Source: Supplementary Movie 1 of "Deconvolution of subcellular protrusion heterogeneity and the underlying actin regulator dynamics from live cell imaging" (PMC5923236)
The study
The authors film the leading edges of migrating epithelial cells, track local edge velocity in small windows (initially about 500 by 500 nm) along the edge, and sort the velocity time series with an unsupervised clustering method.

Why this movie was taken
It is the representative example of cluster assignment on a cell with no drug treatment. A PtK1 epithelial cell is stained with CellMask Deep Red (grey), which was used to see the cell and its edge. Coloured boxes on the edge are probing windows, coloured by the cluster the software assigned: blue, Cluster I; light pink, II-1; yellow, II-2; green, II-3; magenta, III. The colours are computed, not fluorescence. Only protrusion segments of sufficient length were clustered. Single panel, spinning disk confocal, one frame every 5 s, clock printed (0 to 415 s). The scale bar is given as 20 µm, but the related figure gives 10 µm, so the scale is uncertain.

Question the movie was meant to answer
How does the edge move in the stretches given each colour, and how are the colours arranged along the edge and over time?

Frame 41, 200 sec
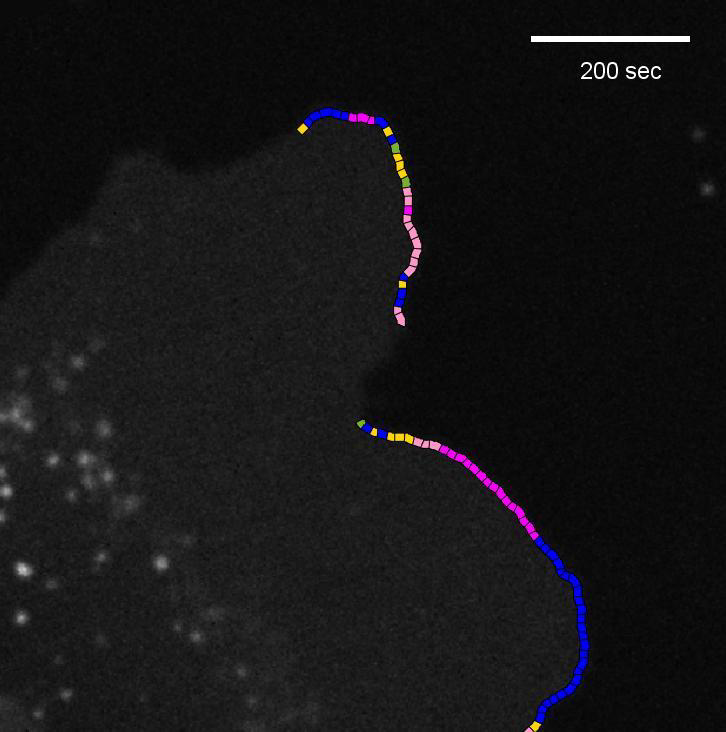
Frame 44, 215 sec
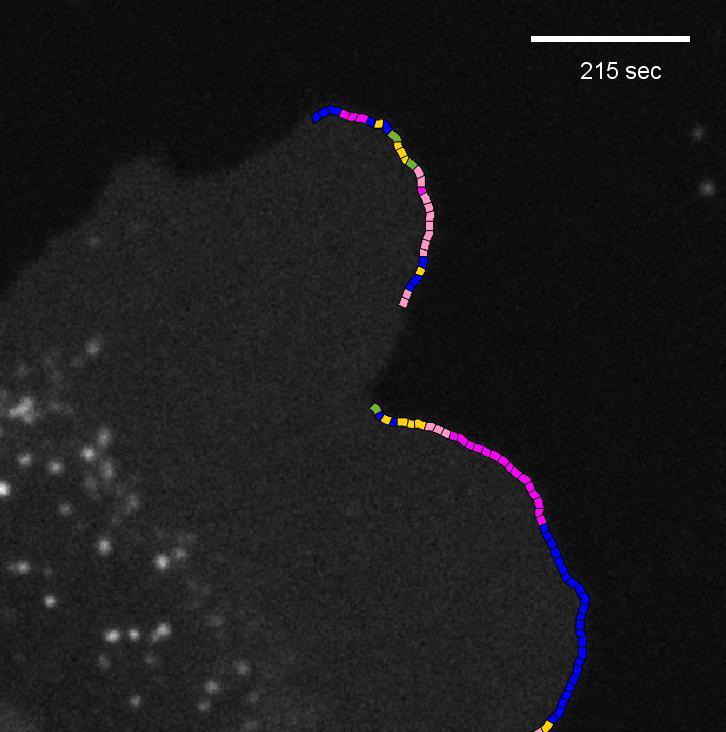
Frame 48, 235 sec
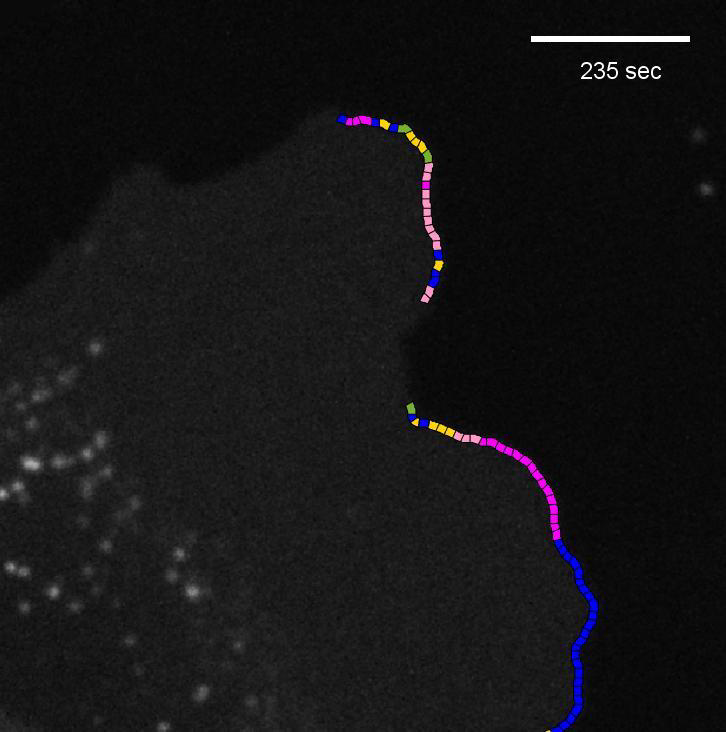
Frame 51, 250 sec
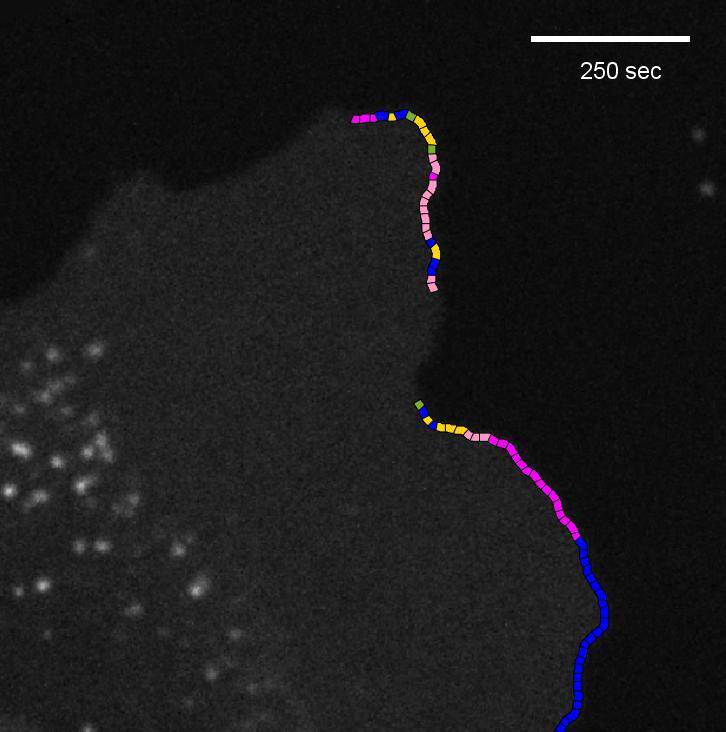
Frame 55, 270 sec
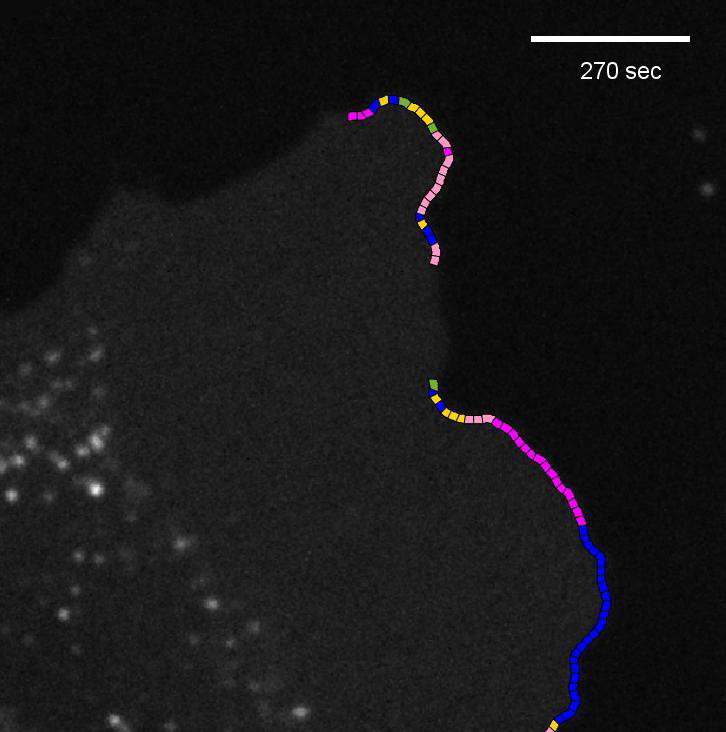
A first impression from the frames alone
One of the most sustained advances in the movie carries no cluster label. Seen: from 200 to 415 s the unlabelled floor turns from a recess into a convex front and moves outward by more than one scale-bar length. Its long-term advance appears faster than the class mean speeds given in the summary. Inference: a length filter is an unlikely reason for exclusion. The segment may have been dropped because it is incomplete at the end of the recording, interrupted, or poorly tracked where windows are created and lost. The clusters could then under-represent long, strong protrusion that follows a collapse.

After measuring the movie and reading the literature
Late-starting advance goes unlabelled because filming stops
In one cell a strong outward advance of the edge has no colour, most likely because it begins about 44 frames before the movie ends while the authors' method only classifies advances that can be followed for 51 frames.

The advance is real: one event in one untreated PtK1 cell. The central lobe collapses until about frame 41, then its floor reverses and moves outward to the end of the film without a coloured box. Followed between its labelled neighbours, it retracts at about 1.5 µm/min and then advances at 1.6-3.3 µm/min (10 µm bar assumed). After the turn none of ten positions slips back by more than 0.14 µm, so it is one continuous bout. The lower end gains about 13 µm, the upper end only 2. Labelled neighbours had moved faster earlier, at 4.5-5 µm/min, so it is not exceptional.

Why no colour? The cause cannot be shown directly, because the raw window traces are not available. The paper gives a sufficient rule: only protrusions followed for 51 frames after onset were clustered, and series cut short by the end of the movie were discarded. In 84 frames the last eligible onset is about frame 33. Colours creep into the recess from both sides, the last boxes appear at frame 33, and none follow in frames 34-37. Unlabelled positions anchored to the nearest label turn outward at frames 37-41 in 8 of 8 cases, against 33-36 in four labelled controls. The controls show the estimate can run three frames late; that leaves two upper positions uncertain but not the six at 40-41. New-label signal also drops after frame N-51 in 6 of 6 movies.

Evidence against: a free backward tracker put the floor's onset at frame 32 in 7 of 7 points, which would have qualified. Its paths cross into labelled stretches in 4 of 4 checked, so I do not trust it, but it shows that tracking is hard here, and loss of windows is the main rival. In the five other movies the same tracker finds 72 of 84 unlabelled advances starting late, but also 129 of 315 labelled ones, so this is weak support. That colours switch on at onset was clear in only 2 of 4 frames tested.

The first reader's observation holds, with 'more than one bar length' true only for the lower half. Its view that a length filter is unlikely is very probably wrong: the filter acts through the end of the recording, which the reader also listed. That the clusters under-represent protrusion after collapse is untested; it would need raw traces from many cells. Exclusion of such segments is explained in print and this advance is not plotted, so interest is low. The lesson is narrow: late in these movies, absence of colour does not mean absence of protrusion.

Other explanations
Short bouts split by retractions (the stated refuter): against, 0.14 µm maximum slip back in 10 of 10 fractions. About 1%. || Windows lost or badly tracked in the gap: for, free tracking is unstable exactly here, more than eight missing values in a row discards a series, and the free tracker's onset of 32 would have qualified; against, the edge is cleanly segmented in the eight frames inspected, window number is constant, and labelled boxes continue up to both sides of the gap. Not excluded without raw data. About 7%. || A protrusion type the clustering cannot place: against, the described clustering assigns the retained series and speeds match labelled neighbours. About 1%. || Drift or display artefact: against, two fixed specks stay put while the edge moves. Under 1%.

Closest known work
PMC5923236 (source, opened): states the rule and the reason; this segment is not pointed out. PMC11538677 (opened, keyword passages only): same kind of windowed pipeline; selects events longer than 250 s and truncates them, and mentions noise padding for shorter series; same selection, different method and aim. PMC8942371 (opened by keyword, no matching passage): protrusion lifetime and Rac1. PMC3914813: abstract only, protrusions travelling along the perimeter. What is left as new: only that this particular advance falls to the stated rule.

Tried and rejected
Free backward tracking in all six movies: gives floor onset 32 in the main movie, contrary to my reading, and fails its labelled control elsewhere; rejected because tracks cross label boundaries, but reported. Label area alone does not separate new labels from box stretching. A labelled/unlabelled area script returned nothing. Box-period spectra too noisy (8-16 px) to settle the scale; zoomed boxes of about 8-10 px (by eye) and Fig. 2's 10 µm bar favour 10 µm, not proven. Top-left labels that vanish by about frame 9 although 51 frames are required imply the recording began before movie frame 1; not otherwise tested. Literature searches found no report of this event.

